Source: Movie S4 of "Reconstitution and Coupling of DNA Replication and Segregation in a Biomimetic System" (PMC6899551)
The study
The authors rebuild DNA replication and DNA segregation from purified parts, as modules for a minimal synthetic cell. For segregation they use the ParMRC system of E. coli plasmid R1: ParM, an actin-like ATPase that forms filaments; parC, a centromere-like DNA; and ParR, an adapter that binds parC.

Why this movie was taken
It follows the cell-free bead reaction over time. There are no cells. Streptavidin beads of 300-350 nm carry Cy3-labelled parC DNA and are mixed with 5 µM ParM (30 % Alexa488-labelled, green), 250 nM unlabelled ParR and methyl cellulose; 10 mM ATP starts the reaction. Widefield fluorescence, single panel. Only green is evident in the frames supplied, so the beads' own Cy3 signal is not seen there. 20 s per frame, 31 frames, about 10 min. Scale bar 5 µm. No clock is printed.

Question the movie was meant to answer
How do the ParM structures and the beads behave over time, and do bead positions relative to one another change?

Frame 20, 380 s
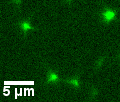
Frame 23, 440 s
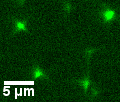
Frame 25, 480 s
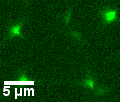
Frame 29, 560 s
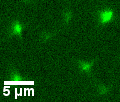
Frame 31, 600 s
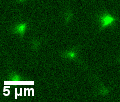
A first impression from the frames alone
Hold and release: the two-armed aster stays against its faint neighbour while two other spindles lengthen, and leaves only when they end. Seen: from 420 to 520 s the two-armed and faint asters stay about 1.9-2.3 µm apart with their ParM touching, and both shift about 1.3 µm in the same direction. Meanwhile the gaps from the two-armed aster to the central aster and to the streak both lengthen at about 70-80 nm/s. The faint line to the streak is gone by 520 s and the gap to the central aster peaks then. In the next 20 s the two-armed aster leaves the faint one at about 75-80 nm/s. Inference: two spindles may load the aster against the faint body, so a third spindle cannot extend until the opposing bundles are lost. One ParM-coated body would then be a hub in a force balance, and its reversal a release event. The notes describe a change of partner but not this timing. Alternatives are a capture delay that happens to end at 520 s, or a local flow that reverses.

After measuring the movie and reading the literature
Pushed bead pauses at neighbour, then springs back
In one event, a bead moving away from two others stayed beside a third bead for six frames and was pushed off it just after the first two gaps had stopped growing; whether the earlier pushing caused the wait is untested.

What is missing comes first. This is one event; no bundle was cut, no force measured, and no matched contact without an opposing spindle could be timed. The cause of the pause is therefore untested.

Beads coated with parC DNA carry ParM asters; when asters of two beads engage, the bundle between them lengthens and pushes the beads apart. The source paper already reports one bead relayed between several partners. Does this movie show more: a bead held against one neighbour by two other spindles?

The motion is real. For six frames (420-520 s) the two-armed aster T stays 1.8-2.3 µm from the faint aster F. Its gaps to the central aster C and the streak S lengthen at 77 and 74 nm/s until 500 s, then S stops receding and C nearly stops. In the following interval, 520-540 s, T leaves F at 79 nm/s, with a line between them at 560-580 s. Other bodies barely move, so flow or drift is excluded.

Two facts favour a load. The summed direction of push lies within 1-11 degrees of F at 440-500 s, although it is 30 degrees off at 520 s and not independent, as those pushes brought T there. And S, at the far end of the T-S pair, sits 2 µm from another faint body, U, at 500-520 s and leaves it in the same interval as T leaves F. One blocked spindle that failed would free both ends; the paper's simulation has such a rule, 'Spindles that can grow no further break'.

More speaks against. T-S fades near the noise and T-C is mostly within it, so the spindles are largely inferred. T and C waited 3-4 µm apart for 16 frames with no visible opposition, and in Movie S1 beads stayed together for several frames with no third bead in view. Of three tight contacts tracked, all ended after the opposing gap stopped growing, but only one was long; the Movie S3 bead turned within about two frames. The T-C peak at 520 s is partly T's own turn.

The stated clock is doubtful. Background flicker matches S3 (r = 0.989), so this is Movie S4 from that recording, and Fig. 3 labels S3 as 210 s, about 7 s per frame. The hold would then last about 35 s.

Verdict: observation confirmed, n = 1. Relay with spindle turnover is the ordinary explanation and is in the paper; a plain capture delay is the likelier reason for the pause, and load-controlled release stays possible. Likely precedents could not be opened.

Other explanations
1) Capture delay: asters meet and wait until bundles engage, load irrelevant. For: T-C wait of 16 frames, S1 wait without a third bead, S3 bead at 3.4-5.8 µm from its upper neighbour for 8 frames. Against: those main-movie and S3 gaps are wider than 2 µm, and the T-F and S-U openings coincide once. About 0.6, the leading account of the pause itself.
2) Load-dependent hold at a hub: about 0.25.
3) Local flow or drift reversing at 520 s. Against: at 520-540 s A, B, C, F and U move about 0.5 µm or less while T moves (-1.1,-1.3) and S (-2.3,+0.9). About 0.03.
4) Depth: F, S and U are faint, perhaps out of focus, so 2 µm in projection is a lower bound. The later T-F line argues that those two engage; S-U is unprotected. About 0.1.

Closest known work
Nearest opened: PMC6899551 (source). Same: relay among several beads, multipolar spindles, a rule that a spindle unable to grow breaks. Left as new: one measured six-frame pause against a third bead while two gaps lengthen, and the same-interval opening at both ends of the T-S pair. PMC11164925 (opened, matching passages only): ParMRC moving DNA to two poles of vesicles; no relay in those passages. PMC4911067 (opened, matching passages only): a different ParM, bundles in cells. PMC3082516 (abstract only): growing actin separating beads under load; different filament, no hub. Garner 2007 (PMC2851738) and PMC2099209 could not be opened, so a likely precedent is unchecked.

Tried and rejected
Drift or flow reversal: rejected. Repeated frames: none, all steps differ by 16-23 grey levels. Source movie S5: rejected by the flicker match to S3. Same area as S3: best alignment only cc 0.66 and tracks disagree, so a different crop. A lasting T-C line: rejected as evidence, mostly within the null; straight-line T-C values from 500 s are contaminated by the scale bar. S3 as a repeat of the long hold: came out against. Load direction as proof: dropped, 30 degrees off at 520 s and not independent.

